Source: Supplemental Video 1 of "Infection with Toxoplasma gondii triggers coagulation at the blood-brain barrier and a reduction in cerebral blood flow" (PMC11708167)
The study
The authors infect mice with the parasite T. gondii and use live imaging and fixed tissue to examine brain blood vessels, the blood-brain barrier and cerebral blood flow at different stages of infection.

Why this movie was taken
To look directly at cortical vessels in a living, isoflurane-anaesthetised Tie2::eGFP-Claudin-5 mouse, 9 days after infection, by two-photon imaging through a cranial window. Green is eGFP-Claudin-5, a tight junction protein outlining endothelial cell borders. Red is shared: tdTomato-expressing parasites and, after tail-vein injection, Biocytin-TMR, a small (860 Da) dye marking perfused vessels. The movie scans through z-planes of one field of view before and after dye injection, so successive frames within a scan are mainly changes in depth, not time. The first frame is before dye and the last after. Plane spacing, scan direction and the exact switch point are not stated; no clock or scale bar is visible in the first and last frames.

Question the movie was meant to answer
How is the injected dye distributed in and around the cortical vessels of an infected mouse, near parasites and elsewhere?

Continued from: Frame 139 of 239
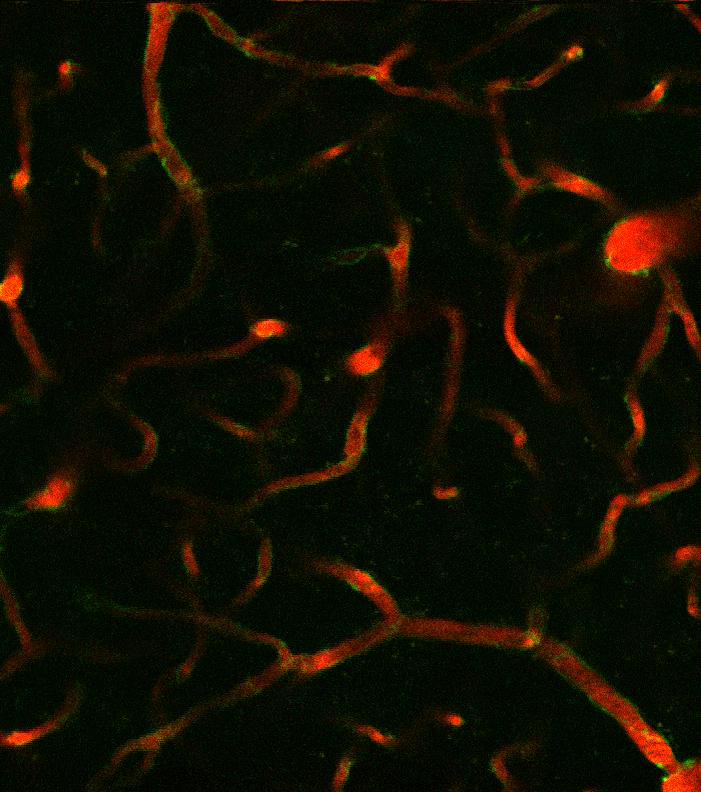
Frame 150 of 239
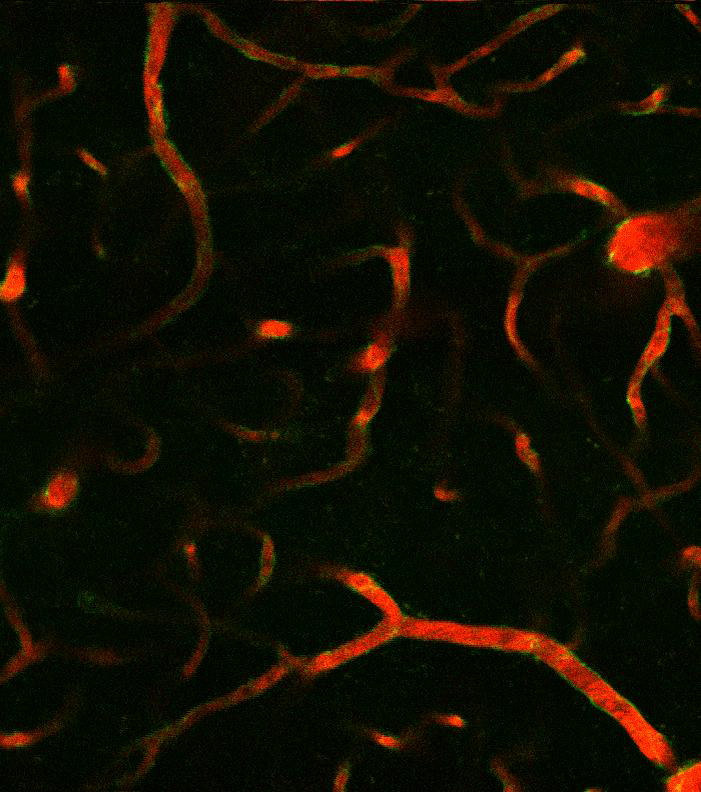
Plasma trickles into the near part of the mid-field side branch but hardly reaches its tip. The Claudin-5-bordered lumen takes on weak Biocytin-TMR continuous with the perfused capillary it joins, about a quarter of that vessel's level, and the far end stays near a tenth. The deeper tip had no dye in earlier views, so the branch is not empty, yet slow entry, a blind end or a plug remains more likely than normal flow.

The candidate parasite row now reappears. Its beads lie at the same site, with similar spacing to the dye-free view at this depth near frame 41, so they are not dye. A dye-filled capillary runs up to one side of the row and dims across it, which places the candidate in or against a perfused vessel. No bright halo surrounds it.

The looping junction near the wide vessel resolves into a dye-filled fork as the fork above it fades. The large branching vessel shows a more evenly filled lumen while the Claudin-5 patch at its bend weakens, as expected when the plane moves from wall to interior. Dark streaks in its lower limb are plausibly blood cells displacing plasma. Dye still follows vessels, with no spreading parenchymal signal.

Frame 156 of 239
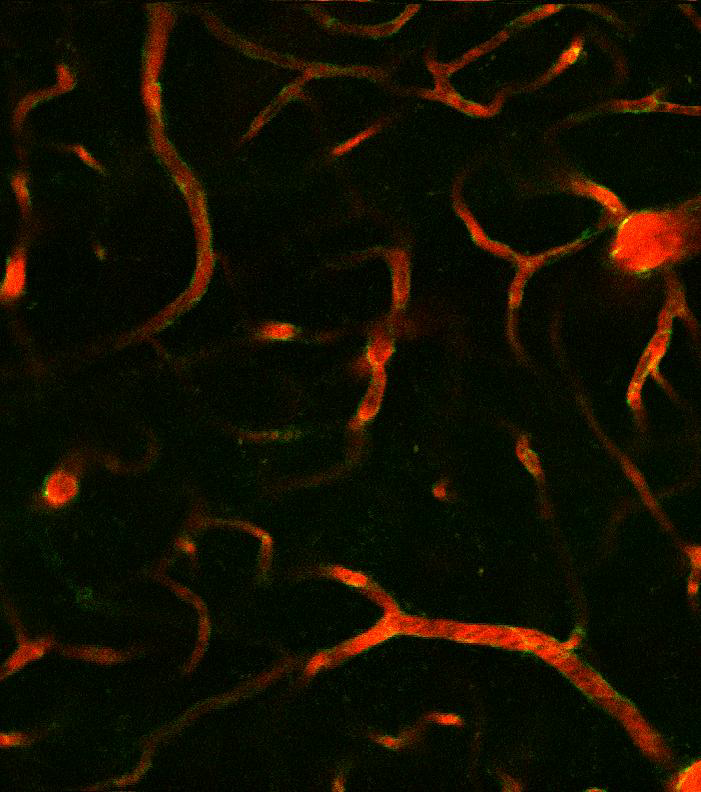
The capillaries deliver plasma through direct links to larger vessels, and two of those links now come into view. The fork's arm gradually becomes continuous up to the wide vessel, with a concentrated Claudin-5 patch where they meet, probably overlapping endothelial borders. A thin capillary also descends to a short, Claudin-5-edged stump at the bend of the large branching vessel. As these appear, the fork's lower limb and a crossing capillary fade, so depth is the likelier cause than redirected flow.

The beaded, Claudin-5-edged segment in mid-field is the candidate parasite row, in the same place as in the dye-free view at this depth, frame 31. Dye adds only modestly to its signal, mainly on the side joined to a filled capillary, and almost none lies in the stretch beyond it. A cell or parasite group narrowing the lumen could cause this; so could a vessel leaving the plane. In other work, infected leukocytes lodge in cortical capillaries (PMC11997185). The adjacent tissue stays about as dark as parenchyma elsewhere, so no obvious leak is seen beside it.

A faint, irregular Claudin-5 patch near the round vessel lacks dye. A soft haze beside the mid-field capillary persists without spreading, which fits an out-of-focus lumen better than leak.

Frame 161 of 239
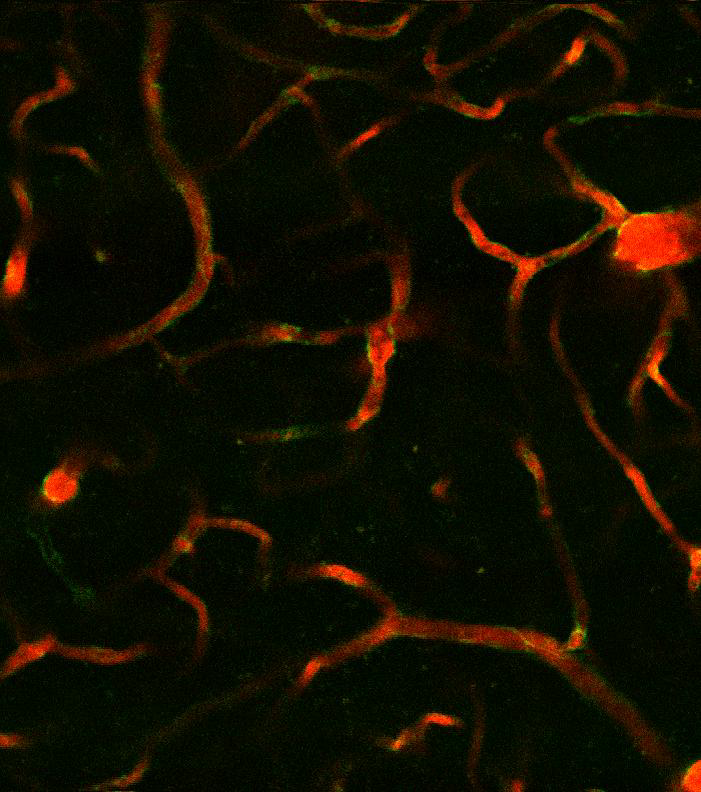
Plasma passes through more complete capillary links, while one endothelial tube still appears empty. Near the round, dye-filled vessel, the faint Claudin-5 patch extends into a narrow strip with paired borders and no clear Biocytin-TMR. The same strip was visible with the same outline before dye, so it is a real vessel, and a non-perfused capillary is plausible. A stalled cell, a regressing segment or a lumen just outside this plane could explain it; no cause can be assigned.

A Claudin-5-rich stretch now links the candidate parasite row to the lower end of the mid-field capillary. That capillary is brightly filled, yet the stretch carries only a trace of dye, little more than a tenth of its level. Dye is therefore present on both sides of this segment but sparse along it. Partial blockage at the row would explain this, although a thin lumen or an oblique wall could too. No dye halo spreads from the row.

A Claudin-5-edged crosslink becomes continuous from a small fork beside the long, large vessel to the mid-field capillary, and the thin capillary fills in down to its stump on the branching vessel. The branching vessel dims as these appear, which fits depth rather than diverted flow. The haze beside the mid-field capillary has not spread.

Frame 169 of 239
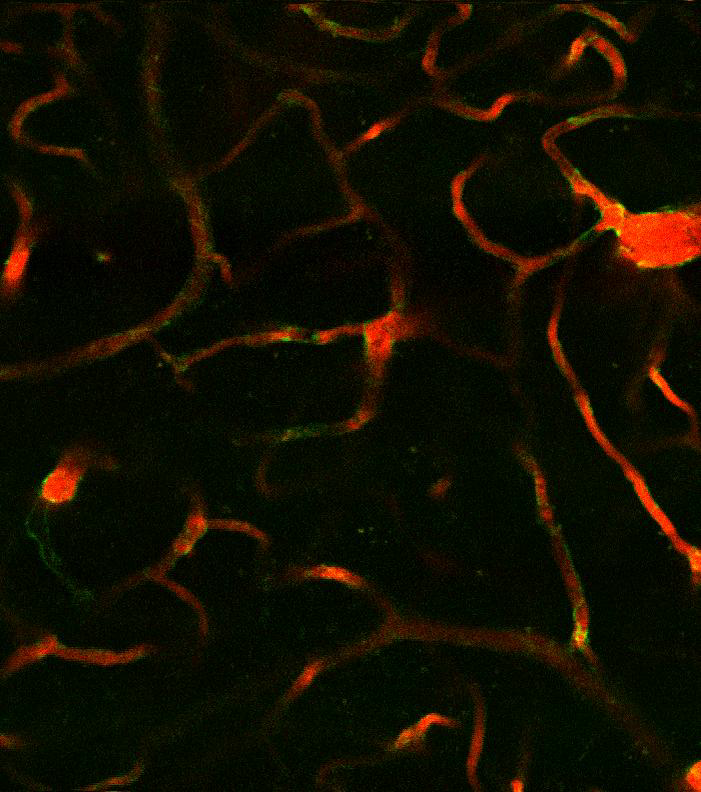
One endothelial tube still carries no visible plasma while its neighbours fill. The narrow strip by the round, dye-filled vessel sharpens into two fine Claudin-5 borders that now run from that vessel's rim to a small terminal patch. Its interior brightens by less than a twentieth as much as a nearby filled capillary. The undyed interior across many views makes an adjacent-plane lumen less likely and strengthens the case for a non-perfused or regressing capillary. The borders are spaced as they were in the dye-free view at this depth, near frame 14, so the tube has not visibly changed width between the two passes. Infection cannot be assigned as the cause.

The candidate parasite row shrinks to its brightest bead, as it did at this depth before dye, and the Claudin-5-rich stretch beside it stays dim.

The haze beside the mid-field capillary now gives rise to a faint, dye-filled branch heading toward the fork's lower limb, further favouring vessel over leak. Above it, a capillary becomes continuous from the small fork into the mid-field vessel. The crosslink and the thin capillary also fill in as both large vessels dim, consistent with depth.

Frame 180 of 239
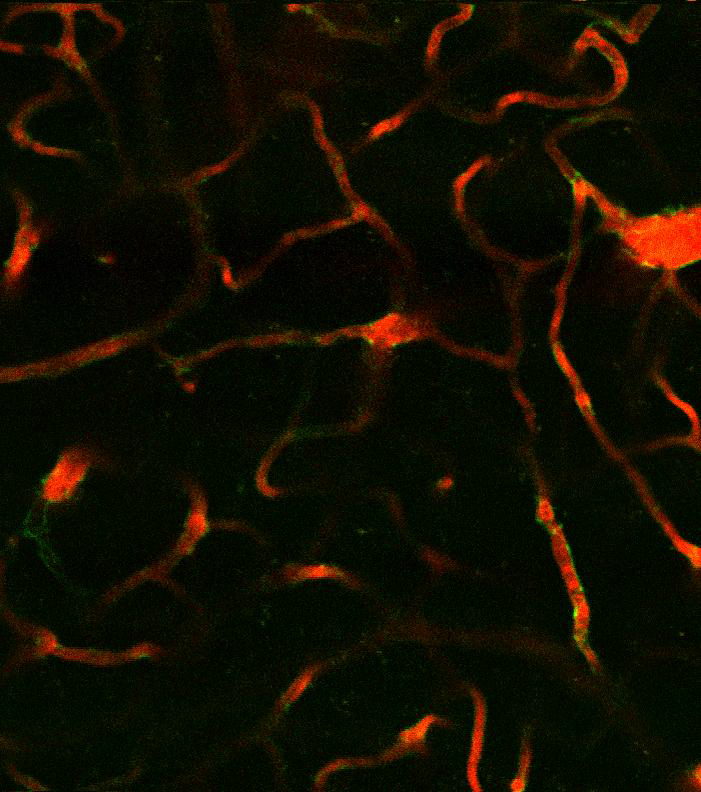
Plasma can pass from the mid-field vessel into the fork near the wide vessel, because the capillaries between them now form a complete path. The faint branch seen earlier gradually joins the fork's lower limb at a three-way junction and continues into the thin descending capillary. Most of the nearby haze therefore belonged to this lumen, not to leak. The long capillary also becomes continuous up to the wide vessel's branch point, and another link reaches the side twig of the long, large vessel. Both large vessels fade meanwhile, as depth predicts. Dark bands within the thin capillary's dye are probably blood cells displacing plasma.

The narrow Claudin-5 strip still lacks clear Biocytin-TMR. Its far end fades while its near end opens into a mesh beside the round vessel, so it remains a candidate non-perfused capillary. The candidate parasite row leaves the plane, and a curved, dye-filled capillary joins the dim Claudin-5-rich stretch where the row ended.

An isolated, compact mid-field spot sharpens. The same site had no such shared-channel signal in the dye-free views, so it is dye in a capillary crossing the plane, not a tdTomato parasite. No spreading leak surrounds it.

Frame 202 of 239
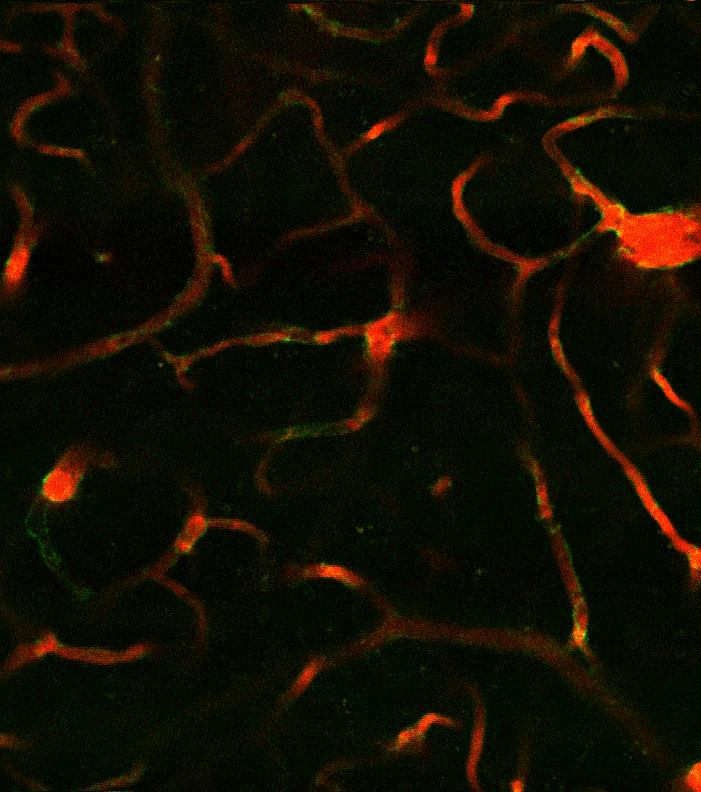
The capillary bed keeps the same plasma-filled connections, and the optical plane has turned back, near frame 187, to retrace its path. The fork's arm rejoins the wide vessel, with Claudin-5 along the link, while the long capillary loses its visible upper connection and the capillary from the mid-field vessel to the fork's lower limb fades. Both large vessels sharpen again, so these reversals reflect depth, not rerouted flow. At the turning point the long capillary kinks for a single view and then straightens, as tissue motion would produce.

The narrow strip regains its two fine Claudin-5 borders and terminal patch but still lacks clear Biocytin-TMR. These are fresh views, not replayed ones, so the strip has now stayed empty on two passes and is a stronger candidate for a non-perfused capillary.

The candidate parasite row also returns, with its brightest bead beside the Claudin-5-rich stretch. That stretch still carries little dye although the mid-field capillary it meets is well filled, so the dim segment is reproducible. Tissue beside it stays dark. The compact spot keeps its dye without a halo, and most parenchyma stays dark, so no obvious leak is visible here.

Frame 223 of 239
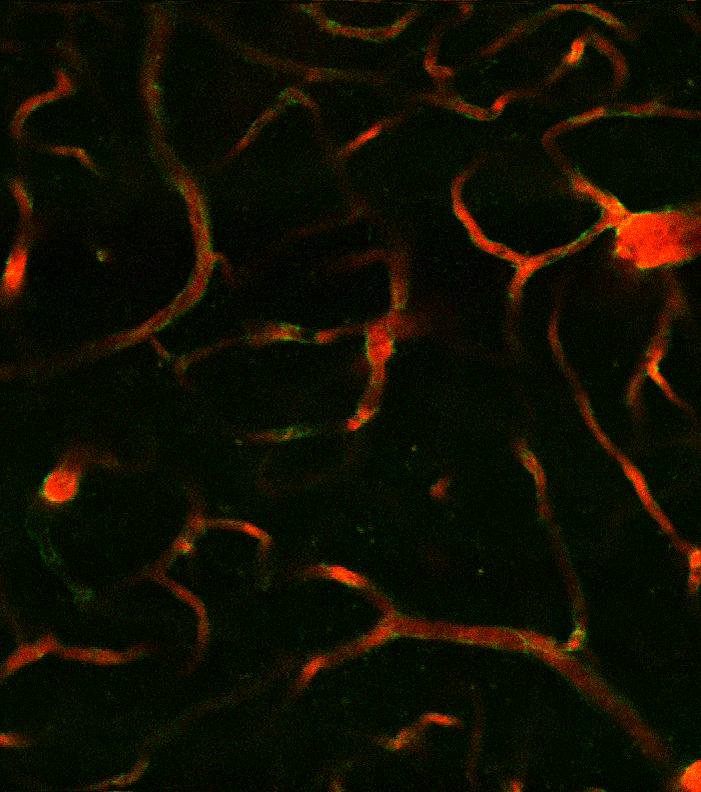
Plasma still fills the connected bed, and the optical plane keeps retracing its path, now slowly. The large branching vessel and the long, large vessel brighten gradually, while the thin descending capillary, the mid-field links and the long capillary's upper part dim. Such opposite changes in connected vessels fit depth better than redirected flow. The fork's arm becomes a fuller lumen with Claudin-5 along its edges. Below the wide vessel, a second capillary fork emerges and extends up toward that vessel's underside, so much of the haze there was probably out-of-focus lumen, not leak.

Fine Claudin-5 seams now cross the large branching vessel near its bend, beside the short stump, where endothelial borders are probably caught in the wall.

The narrow strip loses its upper borders but keeps its terminal patch, still without clear Biocytin-TMR. This fits depth, and the strip remains a candidate non-perfused capillary. The candidate parasite row lengthens again into its beads, with dye on one side and the dim Claudin-5-rich stretch on the other, as on the previous pass. No dye halo surrounds it, so any leak at this site is too weak to see.

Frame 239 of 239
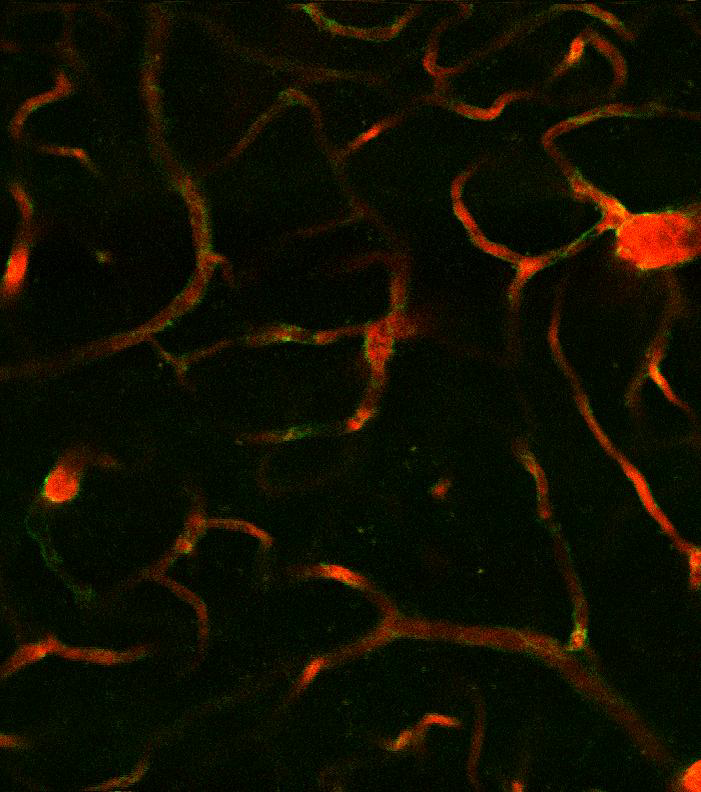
Plasma still fills the same connected capillary bed, and the scan ends with little biological change. The path from the small fork into the mid-field vessel becomes more continuous, while the Claudin-5 seams across the large branching vessel fade. At the mid-field bulge, Claudin-5 mottling replaces some of the bright lumen, as expected when the plane grazes the endothelial wall. These modest shifts fit a small step in depth, not altered flow or junction remodelling.

The narrow strip regains its fine Claudin-5 borders from the round vessel to the terminal patch, still without clear Biocytin-TMR. It remains the best candidate for a non-perfused capillary, with no cause assignable.

The candidate parasite row and its dim neighbouring stretch persist, with dye reaching both ends of the segment and no halo around it. If the beads are parasites, plasma is sparse beside them and the local barrier shows no gross leak.

Overall, dye remains largely within vessels: tissue between them is as dark as when this depth was passed near frame 164, while the lumens have lost about a tenth of their signal. The soft haze beside the bulge persists without spreading, probably from an out-of-focus lumen. Weak or slow leak of so small a tracer could be missed.

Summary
Cortical endothelial cells form one branching network that carries plasma, and they seal their shared borders with Claudin-5-containing junctions that limit passage of small solutes into the brain. No clock is given, so frame numbers stand in for times. Before dye (frames 1–70), Claudin-5 strands bound mostly dark lumens, while the wide vessel has weak signal of its own. A row of puncta on a capillary (about frames 7–50) is the best parasite candidate. Biocytin-TMR appears from about frame 72 and keeps rising to about frame 113. It fills the large fork and the lower branch point first; the wide vessel and the round vessel lag, as venules would. The scan reverses near frame 110 and again near frame 187, so frames 116–187 revisit, with dye, planes first seen without or with less dye. Most apparent stubs join into continuous paths, and several hazes resolve into vessels. A few Claudin-5-lined segments stay undyed or dim.

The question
In this field at day 9, dye fills most vessels, stays largely inside them, and is missing or sparse in a few. Parenchyma remains dark on both later passes, and at matched depth it does not brighten between frames 161–166 and 225–239. Weak or slow leak of an 860 Da dye could still be missed. Near the candidate parasites the comparison is possible because their planes are revisited: the beads of frames 14–41 reappear at the same site in frames 150–169 and 202–239. Filled capillaries reach both ends of that segment, yet dye beyond the beads is only a small fraction of that in the vessel it joins, and no halo surrounds them. This suggests reduced perfusion rather than leak there, if the beads are parasites. It is one site in one animal, with no uninfected control, so infection cannot be assigned as the cause.

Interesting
1. The beaded row sits where dye becomes sparse (frames 150–169, 202–239). Its beads are stronger in the shared channel than isolated specks are, favouring tdTomato, but autofluorescent perivascular cells remain possible. Confidence is moderate for a dim segment and low for cause. Infected leukocytes are known to lodge in cortical capillaries (PMC11997185). Parasite and leukocyte staining of the same segment, with a far-red tracer, would test a plug.

2. A Claudin-5-bordered strip beside the round vessel lacks dye on two independent passes (frames 161–187 and 202–239), with the same outline as before dye (frame 14). Another tube nearby is undyed in frames 93–118, and a mid-field side branch fills only weakly (frames 133–150). Confidence is high that the strip lacks dye, low on cause. Longer imaging, then collagen IV staining, would separate a transient stall from regression; uninfected mice would give the background rate.

3. Filling order differs between vessels in the same planes (frames 76–97): the fork and lower branch point are about half filled around frame 80, the wide vessel only near frame 95. This probably reflects arterial and venous sides. Confidence is moderate, since slow flow could mimic it. Timed single-plane imaging of the bolus, compared with uninfected mice, would show whether transit is slowed.

